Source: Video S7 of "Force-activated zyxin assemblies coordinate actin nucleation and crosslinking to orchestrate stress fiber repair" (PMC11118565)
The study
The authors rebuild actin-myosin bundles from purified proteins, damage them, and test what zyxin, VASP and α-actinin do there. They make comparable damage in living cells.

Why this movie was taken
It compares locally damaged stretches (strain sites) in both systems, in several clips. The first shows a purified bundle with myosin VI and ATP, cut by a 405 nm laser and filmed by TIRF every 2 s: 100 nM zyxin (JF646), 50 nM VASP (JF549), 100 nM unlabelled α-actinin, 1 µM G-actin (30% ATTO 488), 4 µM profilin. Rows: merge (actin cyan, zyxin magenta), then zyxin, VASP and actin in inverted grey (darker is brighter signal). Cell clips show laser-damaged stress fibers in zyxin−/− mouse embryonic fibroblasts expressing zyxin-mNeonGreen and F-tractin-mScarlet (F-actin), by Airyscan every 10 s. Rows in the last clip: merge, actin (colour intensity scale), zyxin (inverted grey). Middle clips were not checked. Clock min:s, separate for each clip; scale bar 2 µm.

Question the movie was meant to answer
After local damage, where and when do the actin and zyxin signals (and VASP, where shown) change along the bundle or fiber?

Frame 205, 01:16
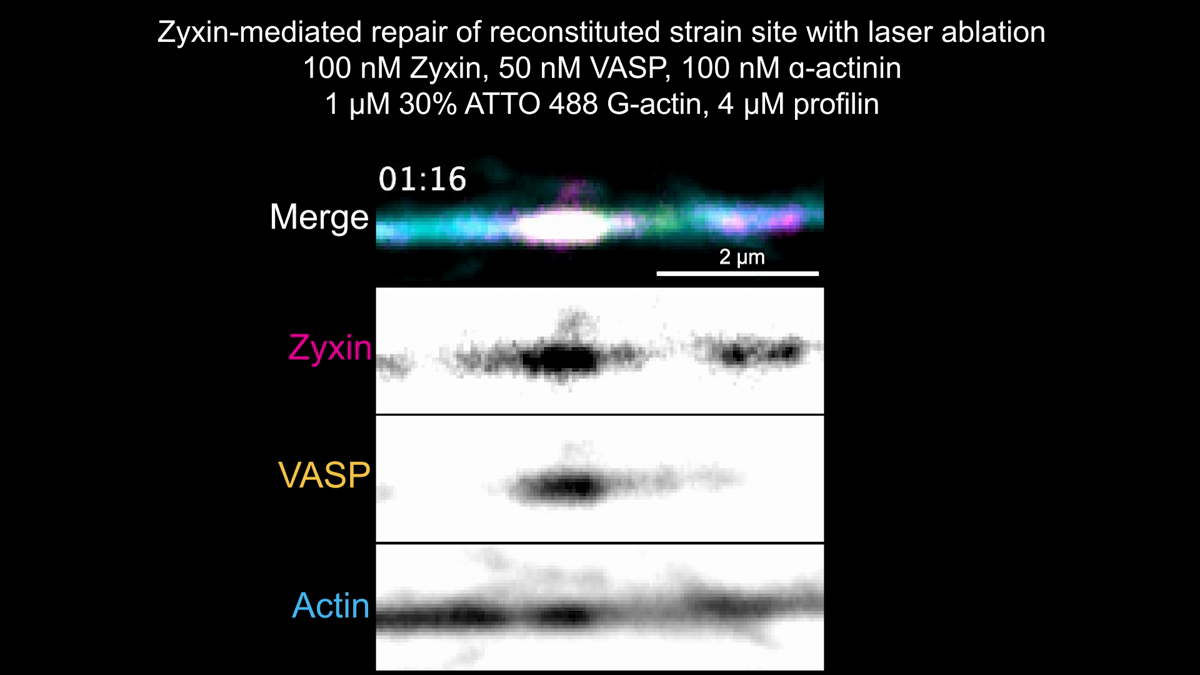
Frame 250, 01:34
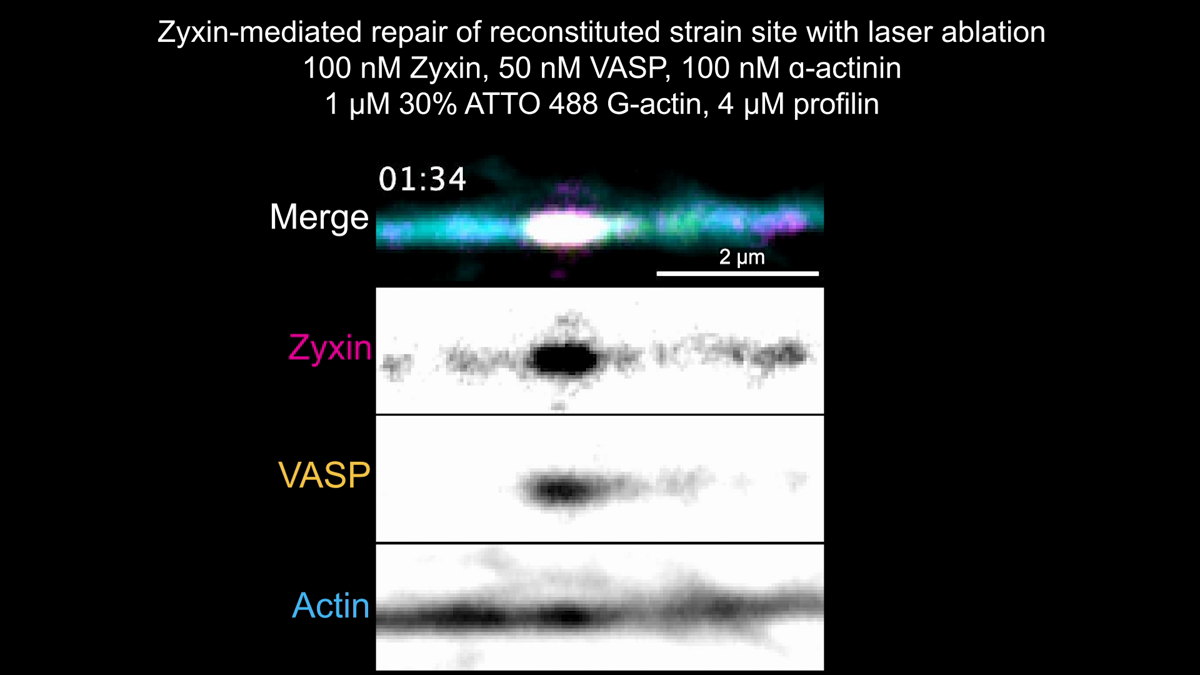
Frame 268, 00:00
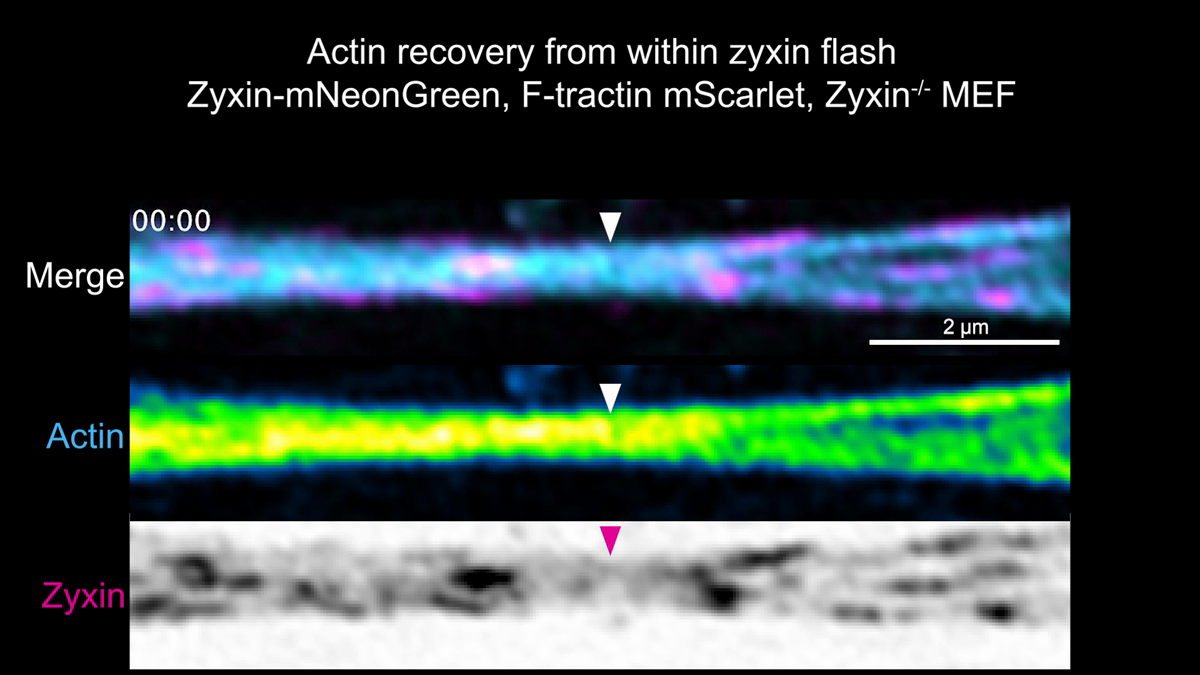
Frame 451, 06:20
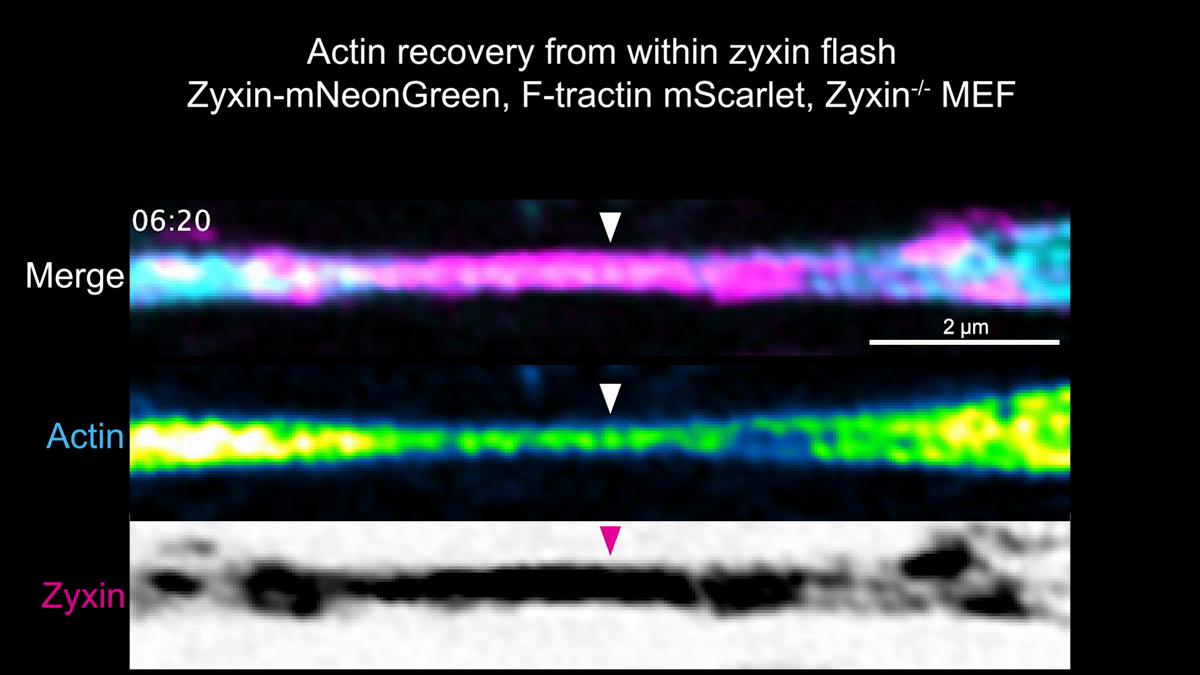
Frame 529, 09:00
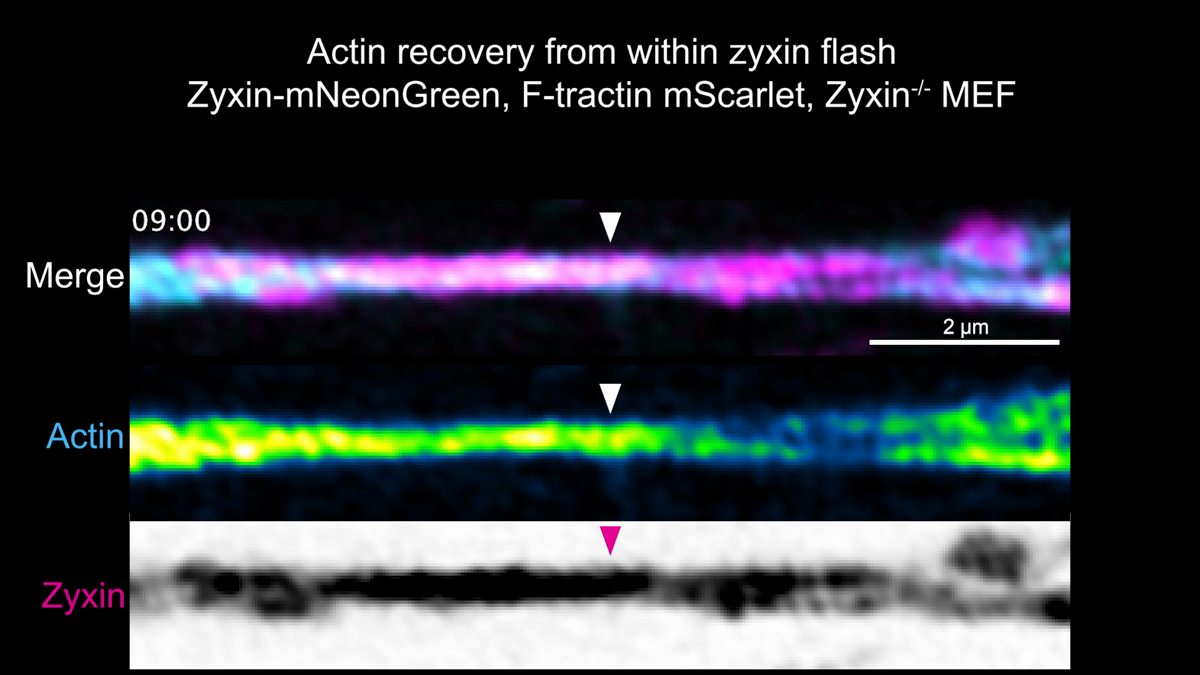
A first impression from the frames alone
Zyxin timing follows mechanical yielding, not time since the laser hit. Seen: zyxin dips near 00:30, probably the laser hit, but actin thins only slowly. Zyxin lines the segment at 02:30-03:00 and is dense by 04:10. In the second, third and 'ends only' fibers, fast opening is accompanied by zyxin within about 10-20 s. Inference: a slow creep phase with intact actin holds little extra zyxin, so laser damage, photochemistry or exposed ends alone do not recruit it. Recruitment may need a strain or load-per-filament threshold, which the slow fiber reaches minutes later. The exact laser time is not marked.

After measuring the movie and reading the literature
Zyxin arrival follows fiber yielding, in few clips
After laser hits on five stress fibers, the repair protein zyxin exceeded its starting level within about 10 to 20 seconds on three fibers that opened at once, but only after about 40 seconds and two minutes on two that first held or stretched slowly; whether stretch itself is the cause was not tested.

The tests that would establish cause are missing: no movie shows a lasered fiber that stays unstretched, and tension was not lowered. What follows is timing in five selected clips.

Stress fibers damaged by a 405 nm laser recruit zyxin to the weakened stretch. The first reader proposed that zyxin follows mechanical yielding, not time since the hit. The different delays are real; the proposed threshold is not shown.

The pulse time can be recovered. In 5 of 5 cell clips zyxin drops suddenly in the 00:30 exposure, in the slow fiber as one 2.3 µm stretch with unchanged flanks. Laser bleaching is the simplest reading. By that clock zyxin exceeds 1.3 times its starting level after 10, 10, 20, 40 and 120 s, so no fixed delay fits these clips.

Two fibers are delayed. In 'even', the flanking puncta hardly move until 50-60 s; then the actin gap opens from 0.95 to 3.95 µm between 50 and 80 s and zyxin goes from 0.91 to 3.17, with no second bleach mark. In the first fiber, two zyxin puncta mark strain: spacing is flat to 60 s, then doubles by 270 s, and zyxin climbs with it, 1.30 at 19 percent, 1.77 at 51 percent, 2.49 at 104 percent. Summed actin signal between the puncta stays at 0.80-0.97 from 40 to 220 s while summed zyxin triples, so thinning looks largely like drawing out.

Several measurements go against a simple strain rule. Zyxin lags opening: in center+one end the gap is already 4.88 µm at 40 s with zyxin at 0.83, and in 'even' actin is 0.22 at 60 s with zyxin at 1.10. In 'ends' the measured gap barely widens after the pulse, yet zyxin doubles. Actin was not intact in the quiet phase, 0.63 by 90 s, and zyxin per remaining actin was already raised, though bleaching affects both signals. The three fast fibers were also the most damaged by 40 s. Strain, load per filament, breakage and damage extent cannot be separated. Strain was tracked in 2 of 5 clips, usefully through the rise in 1. All values come from compressed, bleach-corrected display images.

The source shows the slow fiber in Fig. 6C and the other four in Fig. S7B, with site-specific start times in Fig. S7C, but uses them to locate actin recovery. PMC3749209 already found zyxin within seconds of spontaneous elongation without a laser. What remains new is the pulse clock and one strain series. A myosin-inhibited pulse, plotted against fiducial strain, would decide the cause.

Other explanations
1. Damage extent or laser dose sets the speed. For: deeper bleaching in all 3 fast clips than in both slow ones, and more actin loss by 40 s. Against: 'even' holds for about 30 s then jumps with its opening, with no second zyxin dip at 60 s. About 40 percent as a contributor, 15 percent as the whole story.
2. Bleaching masks early recruitment. For: zyxin starts at 0.64-0.75 in the slow clips, and the return to 1.0 by 60-70 s could be exchange of bleached protein or true recruitment; zyxin per actin already rises. Against: the fast clips start at 0.38-0.50 yet exceed 1.5 within 10-20 s. Sole cause about 5 percent; it blurs the first 40 s.
3. Late filament breakage or exposed ends rather than strain. In 'even' actin loss and opening coincide, so they cannot be separated; about 30 percent.
4. Fixed biochemical delay. Contradicted in 5 clips by delays of 10-120 s; under 5 percent.
5. Display scaling, histogram-matched bleach correction or registration, both used by the authors. Center and center+one end show frame-wide steps. This can bend amplitudes, gap widths and summed signals, but is unlikely to reorder 10 s against 120 s; about 5 percent.

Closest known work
Nearest: PMC3749209 (Smith 2013; opened by search terms). Spontaneous strain sites without a laser, elongation tracked with flanking fiducials, zyxin robust within seconds of strain initiation, paxillin about 14 s earlier. Same: zyxin goes with thinning and elongation, and laser damage is not needed. Left as new: a pulse clock that separates time since damage from time since yielding (2 delayed fibers), and one zyxin-versus-strain series. Smith 2010 (PMC2954498), described there as the origin, is not in the open collection.
PMC3711034 (opened): AFM-damaged, including partly cut, fibers recruit paxillin then zyxin; no delayed yielding in the passages read.
PMC5477492 (opened): local RhoA activation recruits zyxin without cutting, possibly also at compression, which speaks against extension as the only trigger.
PMC11118565: the source. Other searches found nothing closer.

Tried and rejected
Absolute actin from the colour scale: nonlinear and saturating, so merge green was used. A single actin-density trigger: rejected, the two slow clips disagree. A sharp threshold: not seen in 'within'. Puncta tracking in 'even' from 60 to 80 s and of outer 'within' puncta: hits the search limit or crop edge, not used. Puncta in the three fast clips were not tracked; their opening is known only from the actin gap, which mixes bleaching, ablation and extension. A second pulse at 60 s in 'even': no zyxin dip in the fiber, neighbour or background. The neighbouring fiber was also bleached at 30 s (54 to 36), lost actin from 60 s and gained zyxin from 70 s more slowly: consistent, not independent, and not counted.

